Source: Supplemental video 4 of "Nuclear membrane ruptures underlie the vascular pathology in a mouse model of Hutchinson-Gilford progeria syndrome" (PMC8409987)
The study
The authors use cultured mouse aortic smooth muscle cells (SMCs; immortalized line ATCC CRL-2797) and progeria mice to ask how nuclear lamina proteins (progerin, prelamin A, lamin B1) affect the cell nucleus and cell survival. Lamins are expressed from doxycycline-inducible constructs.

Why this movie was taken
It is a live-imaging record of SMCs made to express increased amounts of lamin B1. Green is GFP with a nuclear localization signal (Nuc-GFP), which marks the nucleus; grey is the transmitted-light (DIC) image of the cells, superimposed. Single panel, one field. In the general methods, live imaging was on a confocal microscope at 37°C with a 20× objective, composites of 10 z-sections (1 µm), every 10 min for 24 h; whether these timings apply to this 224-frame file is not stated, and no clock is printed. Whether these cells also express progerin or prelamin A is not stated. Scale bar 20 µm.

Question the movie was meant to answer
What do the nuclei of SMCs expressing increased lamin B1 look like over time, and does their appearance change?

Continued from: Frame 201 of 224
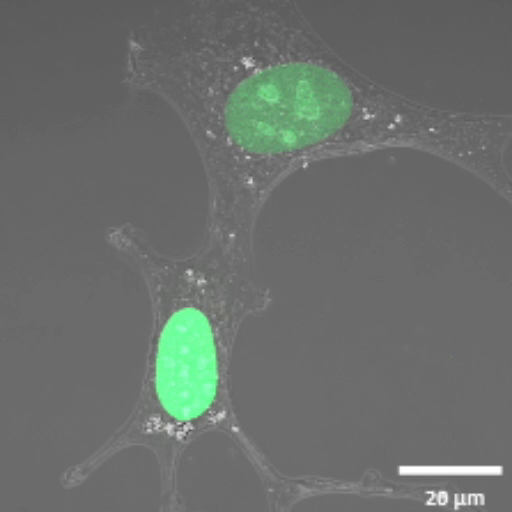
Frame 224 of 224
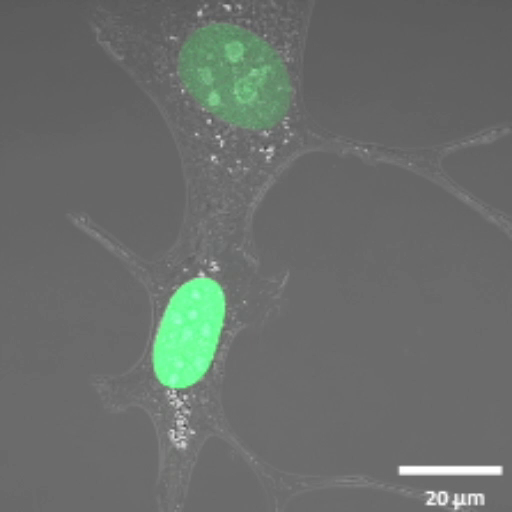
Both cells continue shifting toward the first cell's upper end, each by contracting its rear. The first cell empties the broad arm beside its nucleus: granules leave it and it thins to a forked strand, probably under tension but still held at its far end. The nucleus moves about 12 µm and turns roughly 55° in two swings with a partial return between. Its nucleolus-like patches turn with it, so it rotates as a whole, probably following the changing pull. Its Nuc-GFP keeps dimming at nearly constant size, so flattening no longer explains the loss; slow turnover or bleaching may.

The lower cell's advance is interrupted: its nucleus slips back about 5 µm, recovers as one rear leg withdraws, hesitates, then advances about 6 µm over the last four frames. The granules gather into a column along a remaining leg, while ruffles come and go on both flanks.

Both nuclei end as smooth ovals, without lasting blebs or visible cytoplasmic Nuc-GFP rises. The neighbour's squeezing was reversible, whereas the first nucleus ends broader and rounder than it began. Without a control, neither can be credited to lamin B1, and saturation could hide small leaks.

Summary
Smooth muscle cells pull against substrate and neighbours, so each lost or gained attachment changes the load on the nucleus, probably through actomyosin and LINC complexes. The frame interval is not stated, so times are frame numbers. The first cell lost its side process (by frame 3), its broad link (8) and its side foot (28), recoiling into a spindle while its nucleus lengthened from about 17.5 to 20 µm and narrowed from about 10.5 to 8 µm. It then blebbed and stalled (56–84), with the nucleus reaching 23 µm long. Neighbour contact (about 105–112) calmed blebbing near the link; detachment revived it there before new contacts calmed the whole surface (119–126). The cell flattened and migrated (135–161), and its nucleus broadened to about 15 µm, later 17 µm, and rotated as a whole. The lower neighbour anchored a fan beside the first cell and drew its nucleus, transiently notched (167–170), through a narrow neck (179–185); it recovered an oval. Both cells then shifted the same way to the end (201–224), still linked.

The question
The nuclei remain smooth ovals most of the time, and their appearance does change. The lower neighbour's notches, tapers and recovers (167–185), so that change is reversible. The first nucleus narrows (8–56), then enlarges to about twice its starting projected area and stays large, and its Nuc-GFP dims from about frame 120 to the end. No lasting nuclear bleb, fragmentation or rupture is visible. Faint signal in the bright neighbour's cytoplasm is present in much of the period it is in view (from about 104) but never surges, even during the neck passage. In Supplemental video 1 of the same study, whose condition is not stated here, nuclei carry large blebs and Nuc-GFP floods the cytoplasm, so a large rupture should be recognizable in such recordings; saturation could still hide small leaks. The movie answers what these nuclei look like clearly for the two followed longest. It answers only partly for the population, and not at all whether lamin B1 causes this behaviour: there is no matched control and lamin B1 is unlabelled. In other work, raising lamin B1 reduced progerin-induced ruptures in cultured cells [PMC12290114].

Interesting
Cell-surface blebbing near the link follows anchorage: it eases on contact, returns on detachment and fades again (105–126). The upper arm, however, keeps calming while the link is lost, so anchorage is not the whole control. I am moderately confident of the association, less of the cause, since this is one cell. Micropatterned adhesion, with and without ROCK inhibition, would test it.

The first nucleus roughly doubles its projected area between frames 1 and 161, and the rise begins before any neighbour touches it. Flattening during spreading, as nuclear and cell areas rise together in other cells [PMC4177564], may explain part; cell-cycle growth is a real alternative. Its dimming follows its spreading between frames 148 and 161, but afterwards nearly half the signal is lost at almost constant area. No cytoplasmic rise accompanies this, and an unsaturated neighbouring nucleus kept its brightness while in view (105–123), so neither leakage nor uniform bleaching explains it simply; reporter turnover is possible. Unsaturated z-stacks with a DNA stain and a cell-cycle reporter would separate volume from spreading; a nucleolar marker would identify the bright patches.

The lower neighbour's nucleus passes a narrow neck and recovers without a lasting defect (179–191). This suggests an elastic nucleus, but one event cannot show that lamin B1 is responsible. Matched cells with normal, raised and reduced lamin B1 could be driven through defined microchannels, with a rupture sensor such as fluorescent cGAS or BAF.

